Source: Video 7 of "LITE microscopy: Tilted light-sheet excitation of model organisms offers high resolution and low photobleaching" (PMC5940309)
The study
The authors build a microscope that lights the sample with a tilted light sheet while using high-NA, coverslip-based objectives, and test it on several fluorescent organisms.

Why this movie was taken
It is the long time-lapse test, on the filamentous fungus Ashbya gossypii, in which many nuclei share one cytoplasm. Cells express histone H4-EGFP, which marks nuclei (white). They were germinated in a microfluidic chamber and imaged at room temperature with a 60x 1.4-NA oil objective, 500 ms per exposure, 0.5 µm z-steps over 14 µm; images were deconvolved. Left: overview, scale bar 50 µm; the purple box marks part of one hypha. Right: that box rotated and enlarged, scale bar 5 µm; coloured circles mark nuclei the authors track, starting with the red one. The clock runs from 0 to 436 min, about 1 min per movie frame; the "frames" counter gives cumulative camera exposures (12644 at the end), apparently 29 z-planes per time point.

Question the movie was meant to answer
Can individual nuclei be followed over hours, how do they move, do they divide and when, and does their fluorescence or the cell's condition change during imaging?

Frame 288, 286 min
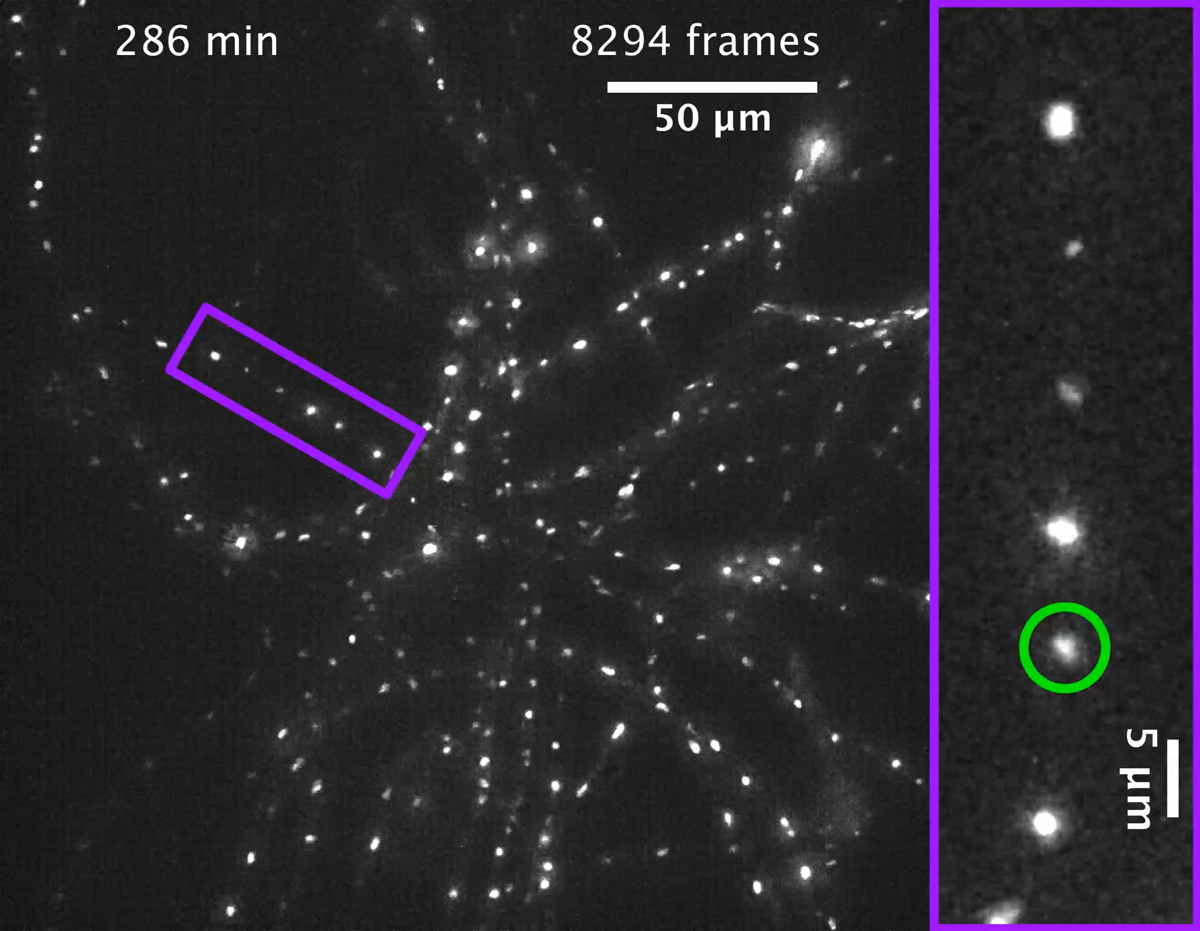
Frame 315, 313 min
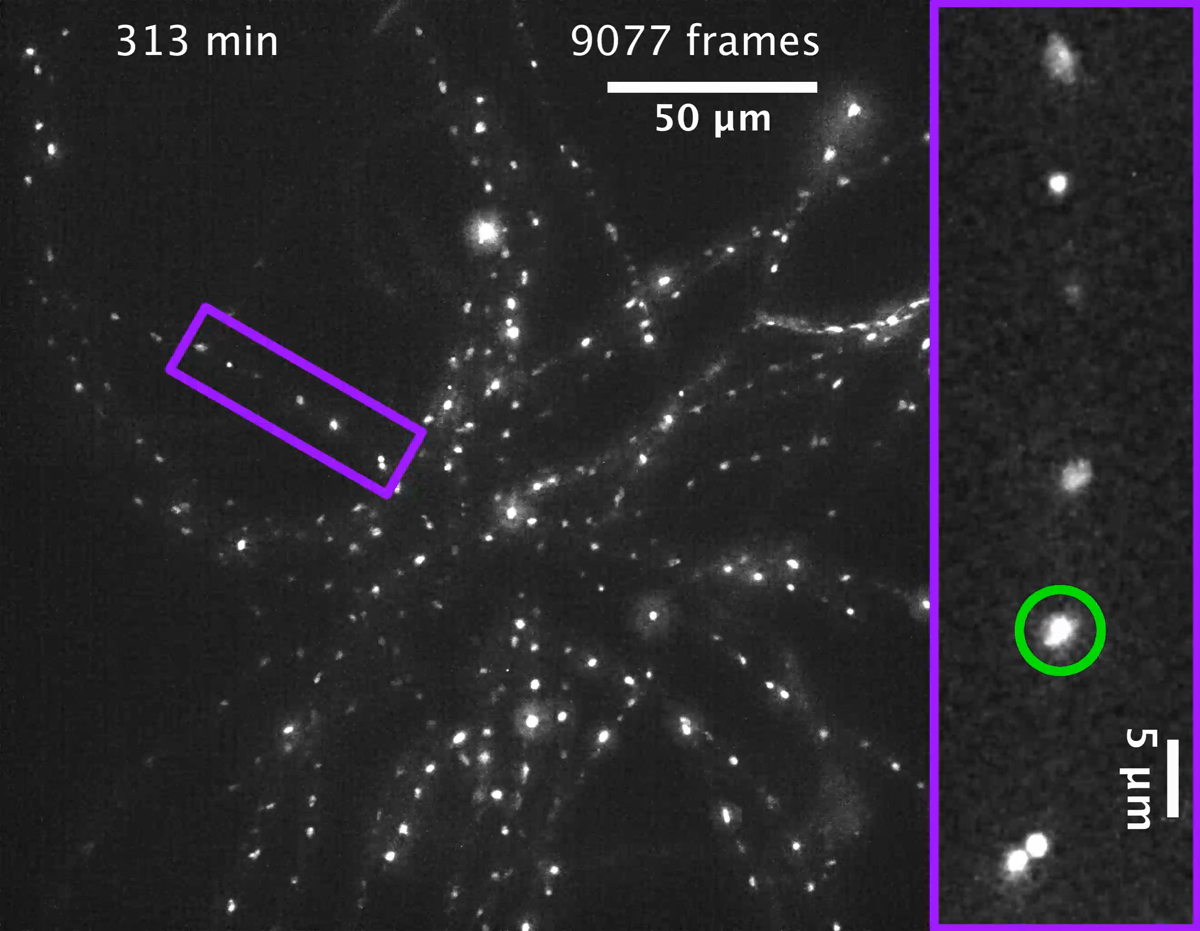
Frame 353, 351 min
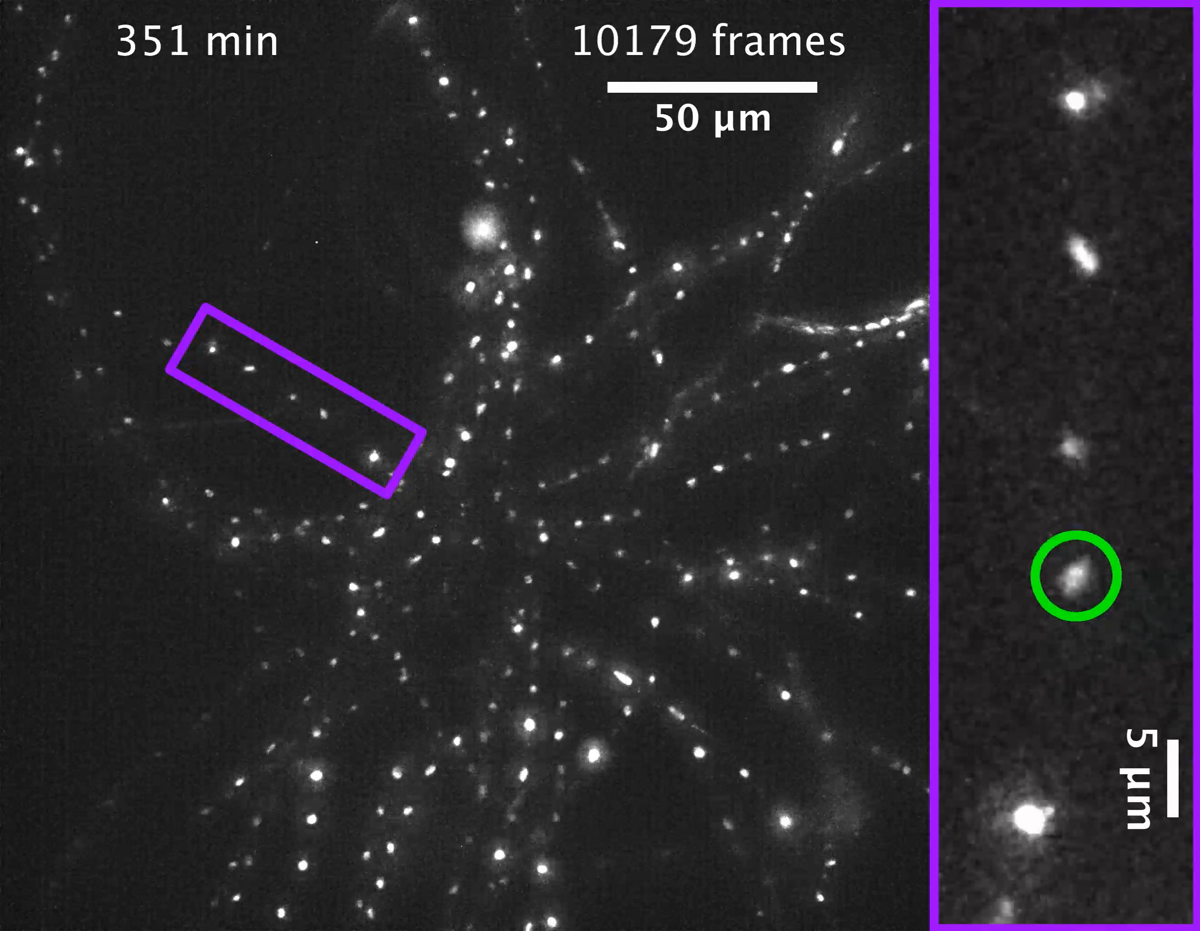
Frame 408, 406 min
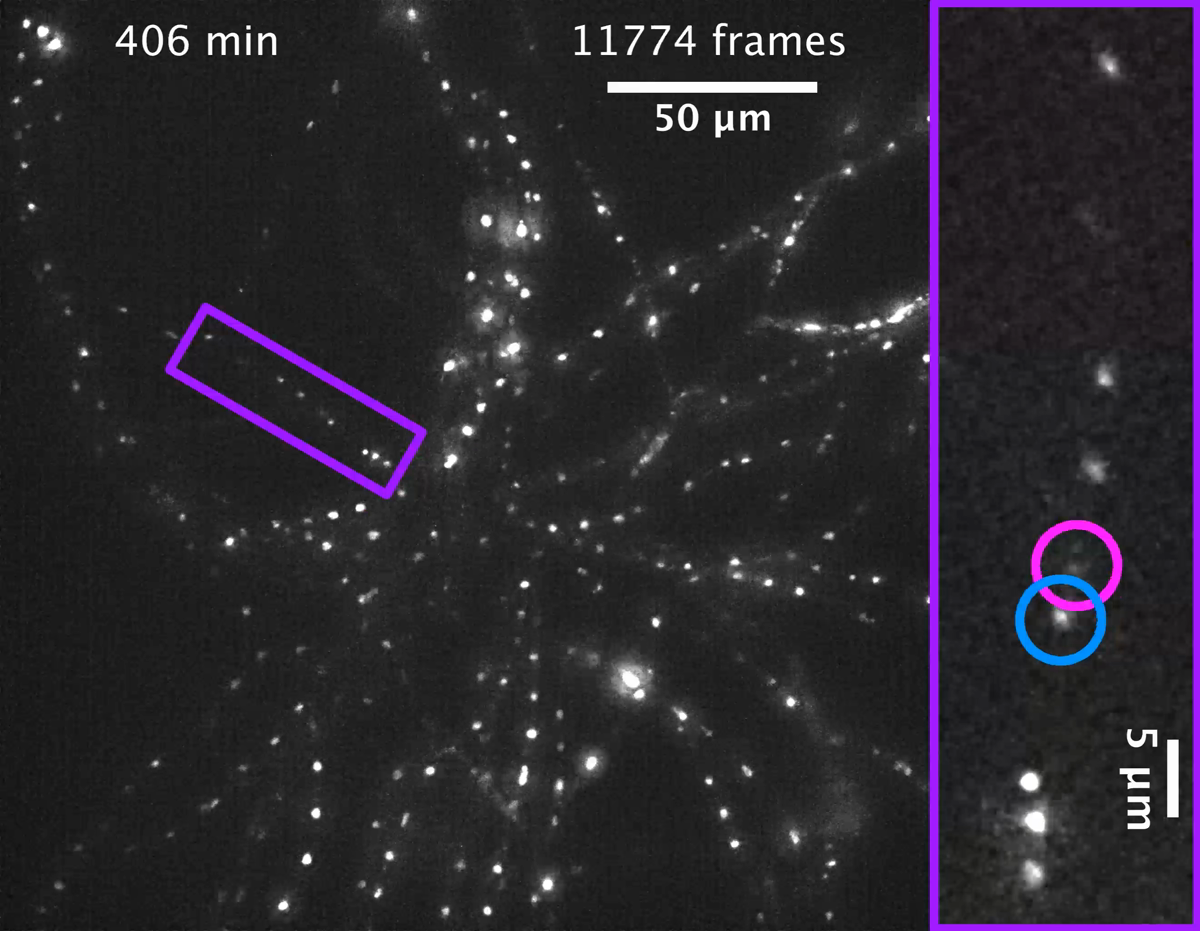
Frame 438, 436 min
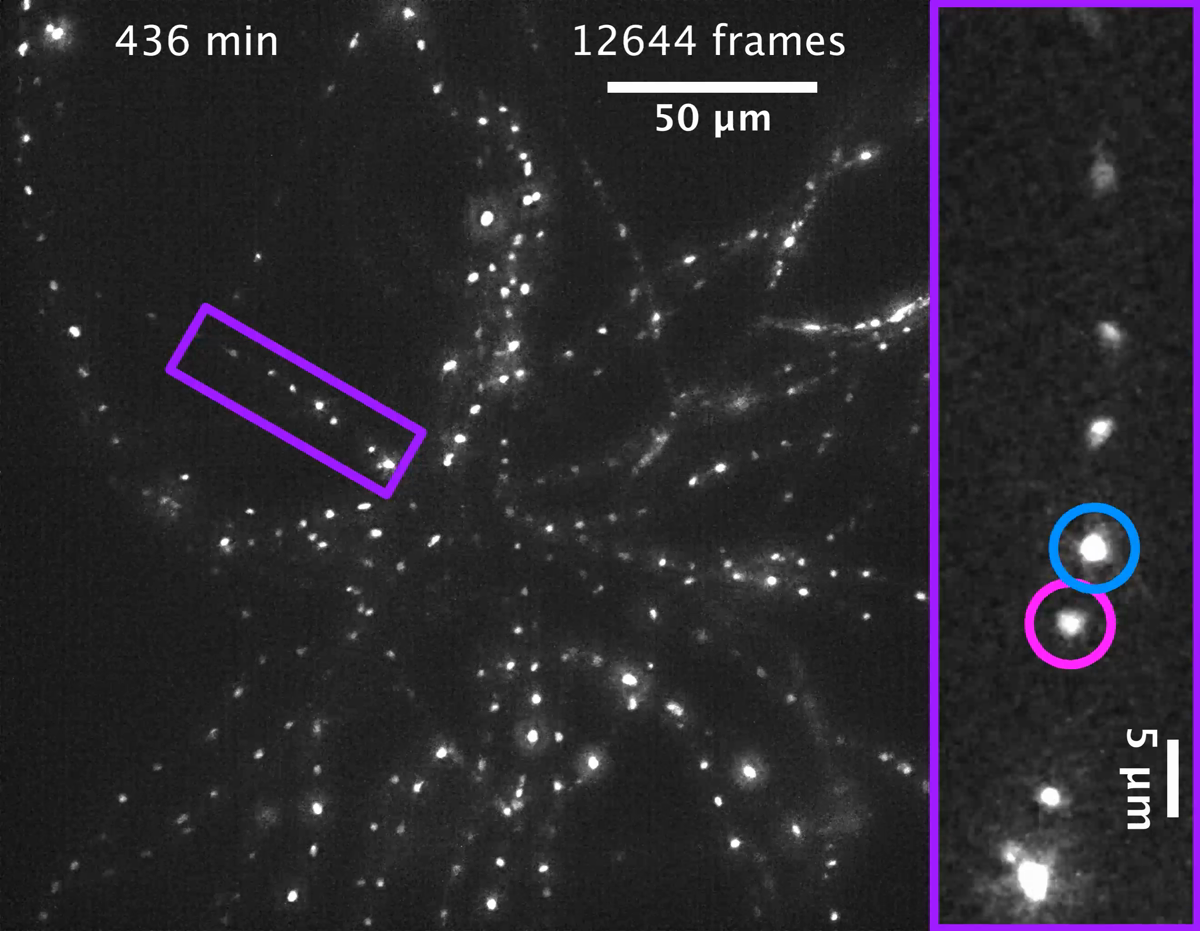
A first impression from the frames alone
Nuclei of a single hypha smear into a streak within minutes, then stop moving for good. Seen: separate H4-EGFP beads at 283 min are smeared at 284 min and form a nearly continuous streak about 40 µm long by 286 min. From about 290 min the pattern stays fixed to the end, while nuclei in neighbouring hyphae keep shuttling. Inference: a hyphal compartment burst, lysed or was sealed off by a septum, and pressure-driven flow squeezed or sheared the chromatin. A sudden cytoplasmic gelling or an extreme flow jam is also possible. The boundary between frozen and active cytoplasm in a connected mycelium is the interesting part, because something must confine the failure.

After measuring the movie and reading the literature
One fungal branch surges, then its nuclei freeze
In one event in one fungal colony, nuclei in a branch shuttled violently for half an hour, a sudden surge pulled nuclei toward it from hundreds of micrometres away, and then about 200 micrometres of tube leading to that branch stopped moving while most other tubes carried on.

This is one event in one movie. Wall, septum, viability and unlit controls do not exist for it, so rupture, sealing and light damage cannot be tested. What can be tested is motion.

Nuclei in a syncytial hypha act as tracers of its cytoplasm. The first reader saw one branch whose nuclei smeared and then stopped. The pixels bear this out and add structure. For about 250 frames the branch shuttles at about 1 µm per minute. From about frame 256 it becomes agitated: the outer 137 µm of path loses 0.38-0.65 in frame-to-frame correlation, against at most 0.22 in 19 comparison segments. At about frame 284 a surge begins, and at 286 the branch smears. Over four minutes 4 of 4 followable nuclei on the far arm, roughly 290-400 µm from the field edge, move 8-22 µm toward the branch, and 5 of 5 on the upper branch move 3-28 µm toward the junction. Smooth creep follows.

By the end, 7 of 12 path segments (0-230 µm) are nearly fixed at 0.93-0.99, two more are intermediate, and the last three still move (0.71-0.74). Seventeen of 19 comparison segments lie at 0.52-0.87; the other two were already high before. Drift and compression do not explain this. Some of the first smear is motion during the z-stack, and overlap thickens the streak near the edge.

Several results narrow the story. Three of 19 comparison segments, all starting beside junctions of the path, also show a record disturbance, so the surge was not limited to the path. Only the lowest third of the upper branch is clearly fixed; its middle still varies. Nuclei there were compressed toward the junction, not drained freely through it. No plume is seen, and branch intensity rises.

Pressure failure at or beyond the field edge remains the best account of the direction and reach of the surge, at about 60%. A disturbance of the off-field part, in a chamber with a narrow neck (Fig. S2), is the main rival. The graded transition at 230-282 µm fits closure or gelling, but neither is seen.

The paper follows only the boxed hypha and calls the cell alive. The streak is visible, unlabelled, in Fig. 6A. Induced rupture with septal plugging is well known, the nearest opened paper being PMC5656841. What remains new is a spontaneous-looking Ashbya case with a prodrome, a long-range surge and a bounded freeze; classic Ashbya papers could not be checked. Laser wounding with nuclear, cytoplasmic and septum markers would decide.

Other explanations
1) External mechanical or osmotic disturbance of the off-field part (bubble, pinch, contact with the chamber), with or without rupture: 20%. For: prolonged back-and-forth motion, compression in the upper branch, no plume. Against: no stage shift, 16 of 19 comparison segments at no record low. The chamber has a 0.1 mm neck (Fig. S2C), but where the colony sat relative to it is unknown.
2) Gelling or energy/motor failure without rupture: 10%. For: jitter vanishes. Against: does not by itself explain 9 of 9 nuclei displaced in one system-wide surge.
3) Jam of nuclei in a live tube: 7%. For: convergence near (660,440), raised intensity. Against: over 100 min without motion in several segments.
4) Overlap or processing artefact: 3%. Overlap near the edge is real and thickens the streak; the codec refresh does not move nuclei.
Light damage as root cause: untested. It could underlie any of the first three.

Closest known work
Nearest opened: PMC5656841 (passages). Laser rupture of Zymoseptoria tritici hyphae: cytoplasm bleeds, pores are plugged by Woronin bodies, the neighbour protected in 69 of 69. Same: pressure gradient, damage confined. Differs: induced wound seen directly, Woronin bodies, rapid sealing. Left as new here: an apparently spontaneous event in Ashbya with prodrome, a surge detected hundreds of µm away and a gradual freeze, cause unproven.
PMC10023807 (passages opened): hypotonic tip bursting and septal plugging in Aspergillus oryzae; induced, no nuclear tracking in the passages read.
PMC6775453 (passages opened): Phytophthora nuclei dragged by flow or stretched in living hyphae; reversible.
PMC7558398 (passages opened): Ashbya septa at branch bases and along hyphae; no rupture in the passages read.
PMC9882315 (abstract in search only): Woronin bodies unique to Pezizomycotina; hence absent in Ashbya by inference.
Searches found no Ashbya rupture or sealing paper. The classic Ashbya nuclear-motion and septation papers were not returned and not read; the search quota was then used up.

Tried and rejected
Stage drift, codec refresh. First control boxes were contaminated by static overlay lines (purple box), giving 0.95-0.97 for the boxed hypha; replaced by 19 path-based comparison segments. Earlier claim that the whole upper branch froze: withdrawn. Claim that neighbours were unaffected by the surge: narrowed to 16 of 19. Net cross-correlation shifts were aliased (proximal value had the wrong sign, controls up to 8 µm), so nuclei were tracked by order. Local-difference map weak: 6.9% of area versus 0.3-0.9% before but 3.6-3.7% in later controls. Creep time constants (about 9-13 min upper branch, 27-29 min for two right-branch bands; a third was unconstrained) are rough.

